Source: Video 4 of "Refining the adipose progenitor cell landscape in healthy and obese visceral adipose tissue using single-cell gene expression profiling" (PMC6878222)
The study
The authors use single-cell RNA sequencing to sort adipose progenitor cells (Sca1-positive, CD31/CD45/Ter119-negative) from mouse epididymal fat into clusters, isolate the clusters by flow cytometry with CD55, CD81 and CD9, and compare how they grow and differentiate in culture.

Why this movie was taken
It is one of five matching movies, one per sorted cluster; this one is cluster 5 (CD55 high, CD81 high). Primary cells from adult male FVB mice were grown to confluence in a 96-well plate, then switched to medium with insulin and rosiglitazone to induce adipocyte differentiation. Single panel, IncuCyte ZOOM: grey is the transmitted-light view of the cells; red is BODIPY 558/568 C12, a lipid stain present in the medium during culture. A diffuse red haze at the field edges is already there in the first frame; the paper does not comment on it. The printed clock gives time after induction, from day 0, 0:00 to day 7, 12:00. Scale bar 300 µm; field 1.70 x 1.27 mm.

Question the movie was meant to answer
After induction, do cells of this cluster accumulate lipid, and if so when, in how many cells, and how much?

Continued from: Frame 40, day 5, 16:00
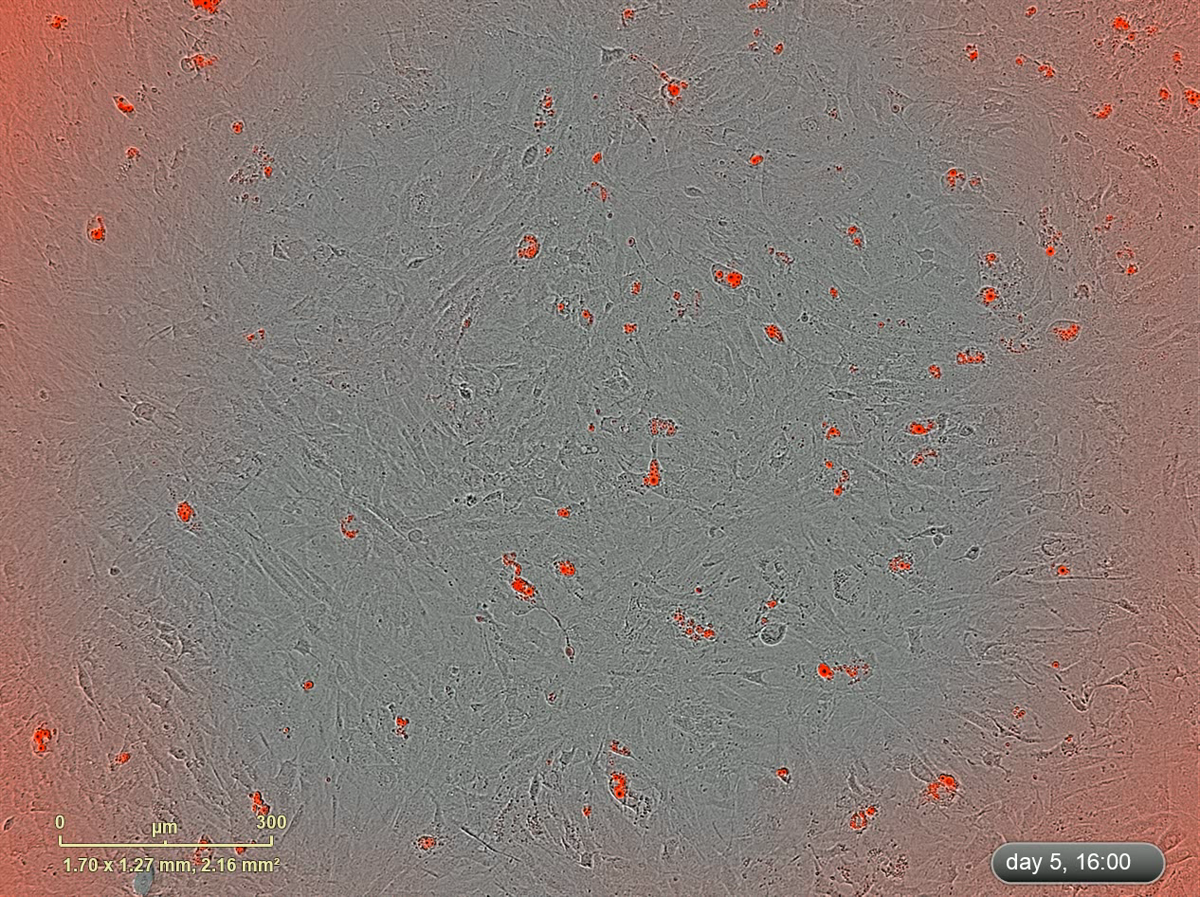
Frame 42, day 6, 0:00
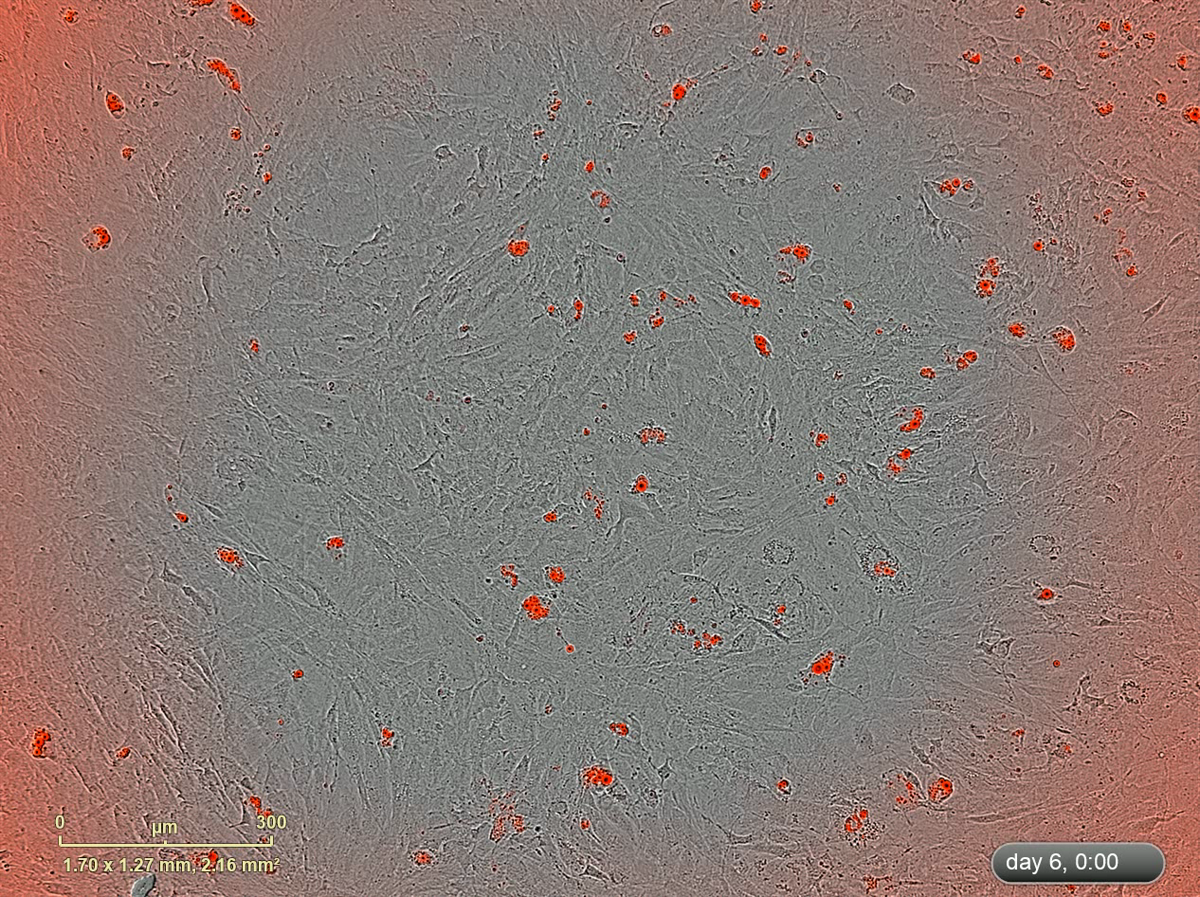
Lipid storage has picked up again: over eight hours BODIPY-marked groups rise by about ten and stained area by about a quarter, though part of that comes from a crisper image. Existing stores are being enlarged and rearranged while some late recruits join. At lower right, near the margin, a spread cell absent or unremarkable at 136 hours showed faint puncta in its granules by 140 hours and clearer ones by 144; a second spread granular cell near the lower margin did likewise. Several older responders now hold larger, separate droplets, as continued triglyceride synthesis would produce.

Granules do not guarantee quick loading. Two granular cells right of centre remain unstained: one has tightened into a ring, while the other now overlaps a stained neighbour, so that composite should not be read as one cell filling.

Adipogenic cells still migrate: one above and right of centre moved about 80 µm, and a left-hand responder elongated, then occupied a site roughly 85 µm away, with a smaller stained body near its old position. That could be division, a shed fragment or another cell. The large round unstained cell disappeared within four hours, compatible with mitosis or detachment. Most of the sheet stays lipid-free.

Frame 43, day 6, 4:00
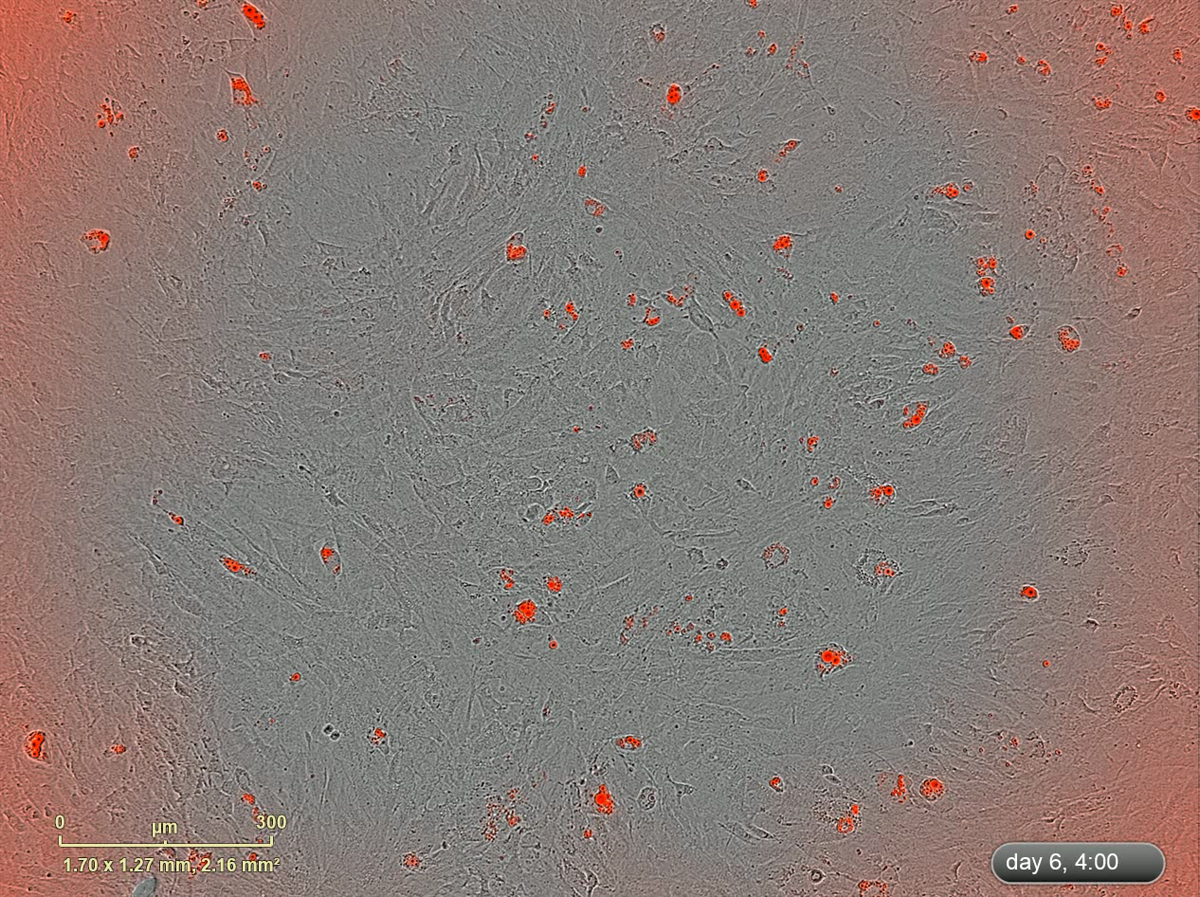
Loading of older granules continues, and one of the cells I had described as still unstained has now crossed into visible lipid storage. The tightened granular ring at lower right, which lacked BODIPY at 144 hours, carries puncta around much of its circle four hours later, again as if small droplets were taking up fatty acid around a clear nucleus. The spread granular cell to its lower left also has clearer puncta, while in the overlapping pair signal stays confined to one sector, so most of those granules remain unloaded.

Mature responders are rearranging their stores. Near the lower margin, one shows a more prominent large droplet, as growth or fusion could produce, whereas a central cluster has spread into separate droplets. A stained pair right of centre drew together and shifted about 50 µm, so lipid-bearing cells remain motile.

Two small, touching, unstained round bodies at lower left could be newly divided daughters or dying cells. Most of the sheet remains fibroblast-like and lipid-free.

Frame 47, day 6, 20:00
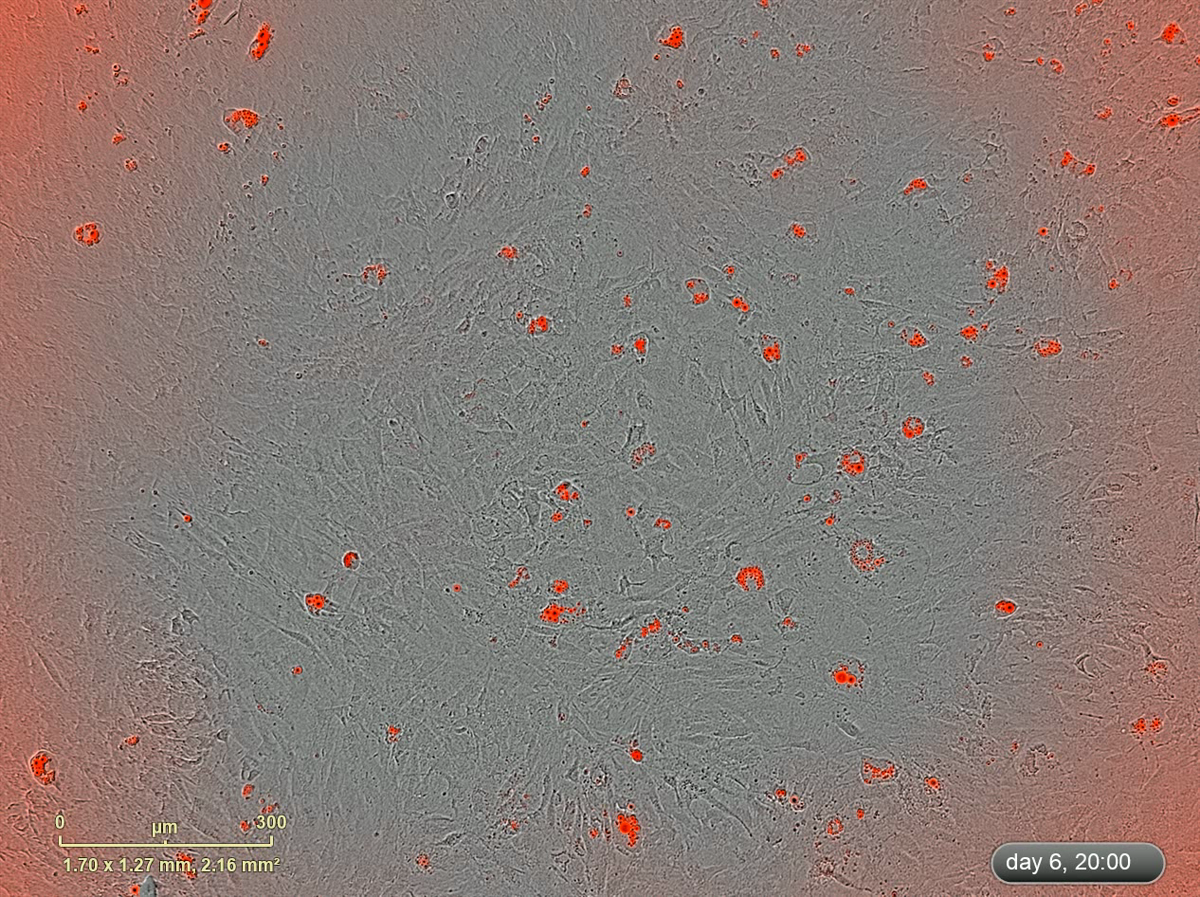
The late-loading granular cells are catching up, so cells at the droplet stage are still maturing faster than new ones visibly join. The granular ring right of centre, weakly stained at 148 hours, filled steadily and is now a strong BODIPY horseshoe around a clear middle, probably the nucleus. Its larger neighbour, whose granules were mostly unloaded beside a stained cell, stayed so until about 156 hours and now carries puncta around most of its ring. Lingering overlap may add to that signal, but its spread around the ring favours fatty acid entering the cell's own small droplets. One puncta-bearing cell newly seen above and left of centre could be a recruit or a migrant.

Lipid-bearing cells still migrate: the spindle at lower left travelled roughly 125 µm while its neighbour moved about 30 µm, then rounded up. The paired unstained bodies vanished within four hours, compatible with flattened daughters or detachment. Most of the sheet remains fibroblast-like and without visible lipid at 164 hours.

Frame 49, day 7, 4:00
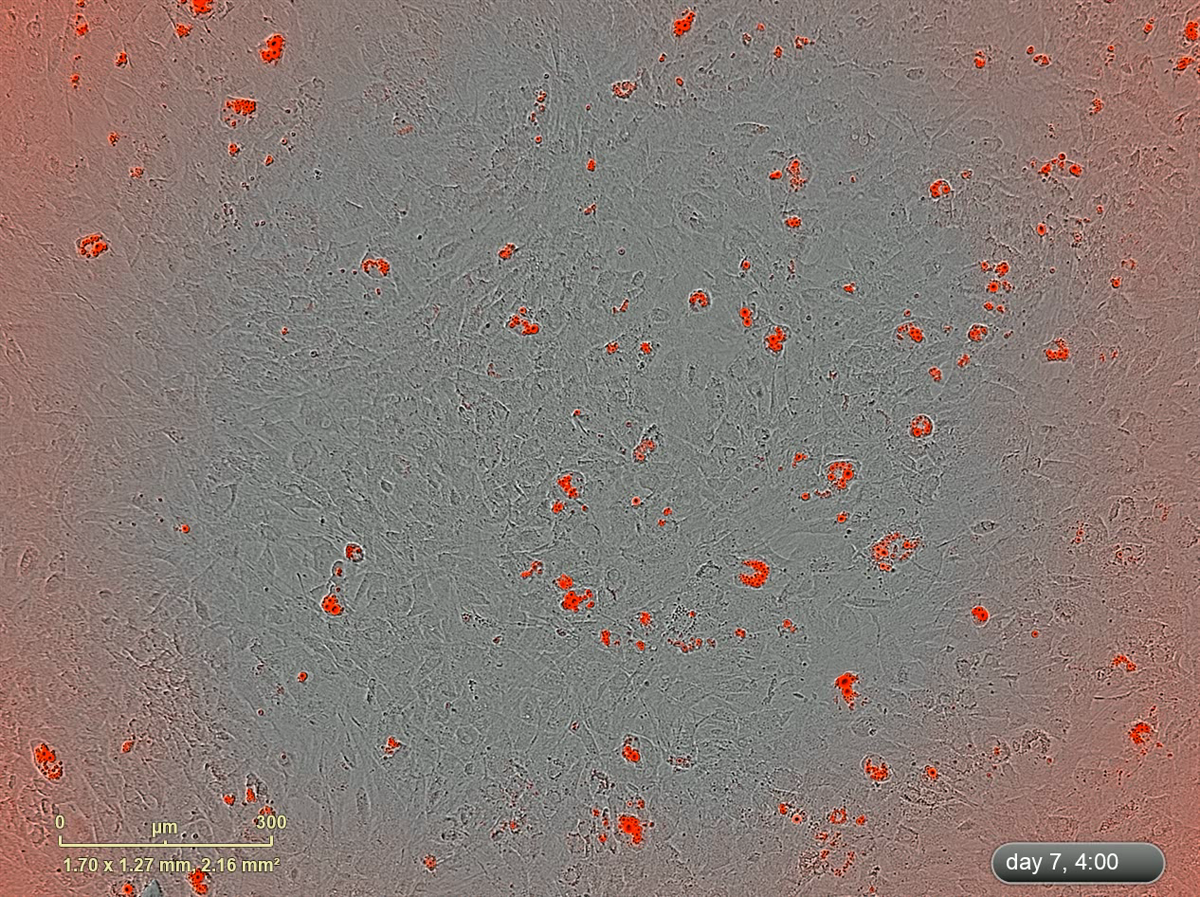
The late-loading cells keep maturing, and the earlier stages of the path are still occupied at 172 hours. The larger granular ring right of centre first tightened, then spread out again, and now carries bigger, stronger BODIPY droplets around its whole outline. Triglyceride is probably being added to its own droplets, but the stained neighbour that overlapped it was not seen to leave, so some of the signal may belong to that cell. The puncta-bearing cell above and left of centre has filled into a crescent, and a granular cell near the upper margin gained clear signal mainly in the last four hours.

Below centre, a ring of dark, unstained granules has emerged beside a stained arc, perhaps a new cell at the pre-loading stage, though migration or the crisper focus could also reveal it.

Older responders remain plastic: one below and right of centre drew its spread droplets into a narrow body, and another near the right margin spread its compact signal into separate droplets. Most of the sheet still shows no stored lipid.

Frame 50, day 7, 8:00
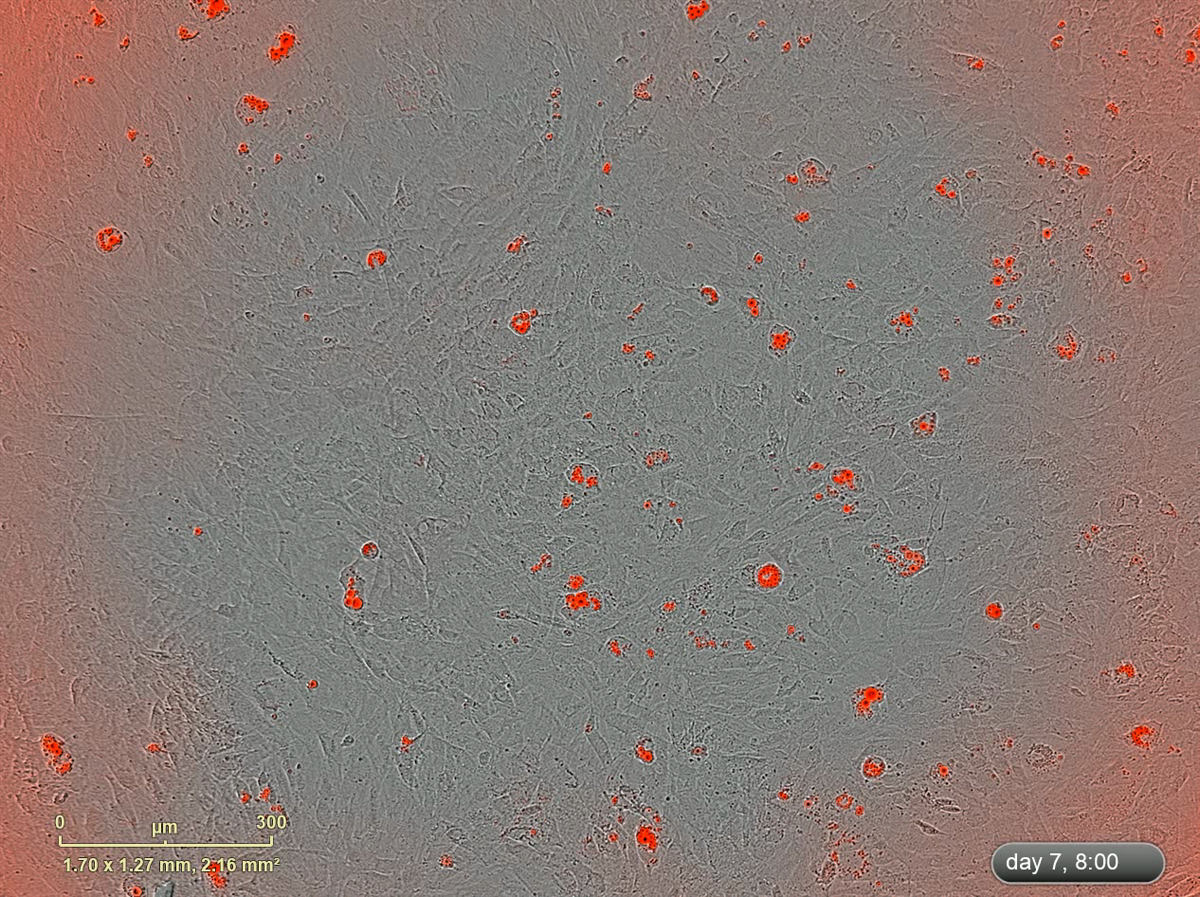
The lipid-storing cells mainly reshaped and redistributed their stores over these four hours, with no clear rise in the number of BODIPY-marked groups. The strong horseshoe right of the lower centre has closed into a compact, sharply edged, nearly complete ring around a small clear middle, as expected if the cell rounded up and drew its droplets around the nucleus. Its larger late-loading neighbour did the reverse: its ring opened into a wedge, with the larger droplets at one end and smaller ones trailing behind. One cell may have spread or begun to move, or two overlapping cells may be shifting against each other. A round responder above it has become angular. Even well-filled cells therefore remain plastic at 176 hours.

Below and right of centre, one responder now holds two prominent stained masses where droplets were more scattered, through clustering, growth or fusion.

The dark granules below centre are still largely unstained and now lie about 35 µm farther from the stained arc, which supports a separate cell awaiting loading. Most of the sheet remains fibroblast-like and without visible lipid.

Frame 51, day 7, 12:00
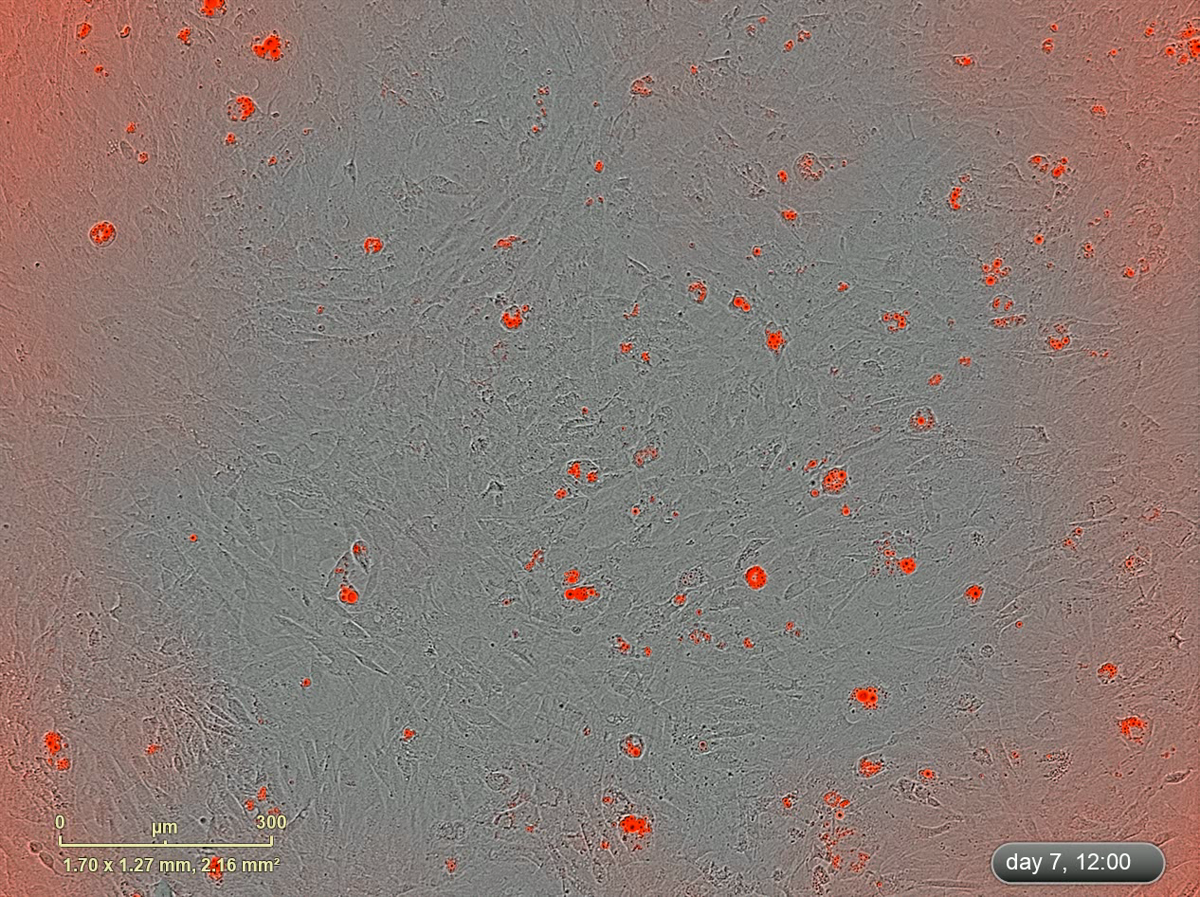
The lipid-storing minority was still rearranging its droplets at 180 hours, with no clear rise in BODIPY-marked groups. Right of centre, one responder rounded up and gathered its irregular masses into a tight set of distinct droplets, while the compact ring cell below and left of it held its shape.

The wedge-shaped cell beside that ring now appears as a compact, strongly stained body next to a looser, weakly stained granular ring. One cell may have pulled its larger droplets together, or two may have separated; division is possible. Some of the loading seen earlier at this site may therefore have belonged to an overlapping cell rather than to the ring. The dark granules below centre remain largely unstained.

This cluster can therefore accumulate lipid, probably from about 40 hours, but patchily: scattered responders hold many small-to-medium droplets, while most of the sheet remains fibroblast-like. Whether those cells are resistant or simply slow remains unresolved.

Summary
Insulin and rosiglitazone push adipose progenitors toward fat storage: rosiglitazone activates PPARγ, insulin supports lipid synthesis, and responding cells pack triglyceride into droplets, where the fatty acid analogue BODIPY C12 collects. At induction this cluster was a confluent, fibroblast-like sheet without stained droplets, and it stayed so through 28 hours. The first compact signals appeared at about 32 hours, when debris was still a possible source. By 40 hours roughly ten persistent, growing groups made lipid storage likely.

Marked groups rose to about 30 at 64 hours and, with the fastest recruitment between about 84 and 108 hours, to 65–70 at 98 hours and about 75 at 108 hours. Little was added until about 130 hours; numbers then climbed again to about 95–115 and levelled off after about 160 hours. Total stained area roughly doubled between 98 and 180 hours. New responders often showed dark granules first, then puncta, then larger droplets around a clear centre, probably the nucleus. Early responders meanwhile rounded, spread, moved and rearranged their stores. From day 5 onward stained area grew faster than the number of groups. At 180 hours the responders remained scattered among cells that were still spread and without visible lipid.

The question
Yes: some cells accumulate lipid. Onset is probably 32–40 hours, and recruitment then proceeds cell by cell, in bursts. The final frame holds roughly 95–115 marked groups; some share a cell and a few are single stained bodies about 10 µm across, so responders are a clear minority. Most contain several small-to-medium droplets, and a few are densely filled: the largest tenth of groups grew to about 870 µm² while the median stayed near 200 µm².

The movie answers "whether" and "when" fairly clearly: compare day 0, 0:00 with day 1, 16:00, day 3, 4:45 and day 7, 12:00. It answers "how many" and "how much" only partly, because nuclei are not marked, marginal haze hides weak signal, and stain intensity is uncalibrated. Measured the same way, the matching movies end with about 95 groups for cluster 1, and about 350, 320 and 240 for clusters 2, 4 and 6 by day 6, 9:26. This cluster thus resembles cluster 1 and lags the others in extent, though not in onset, since cluster 4 first stained later. One field per cluster and a different clock schedule in the other three make this a rough ranking.

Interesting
1. Granules often precede BODIPY signal by hours, sometimes more than a day. They may be young droplets, perhaps filled first with lipid made from glucose, or other vesicles. Overlap with a stained neighbour complicates some examples. Confidence is moderate for the sequence, low for their identity. Test with live perilipin and neutral-lipid reporters, plus labelled glucose.

2. Lipid-bearing cells migrate tens of micrometres to about 200 µm and alternate between round and spread shapes, so storage may begin before adipocyte shape is fixed. I am fairly confident of movement, less so of individual paths. Some could be dye-loaded phagocytes. Test with nuclear tracking, PPARγ or adiponectin reporters, and CD45 or F4/80 staining.

3. Neighbours in one sorted cluster respond days apart or not at all. This could reflect mixed commitment, local inhibition or chance. A low response fits human DPP4-positive progenitors, which proliferate more and differentiate less than DPP4-negative ones [PMC9542856], although DPP4 was not scored here. The pattern is clear, its cause is not. Test with lineage barcoding, clonal culture and re-induction of sorted non-responders.

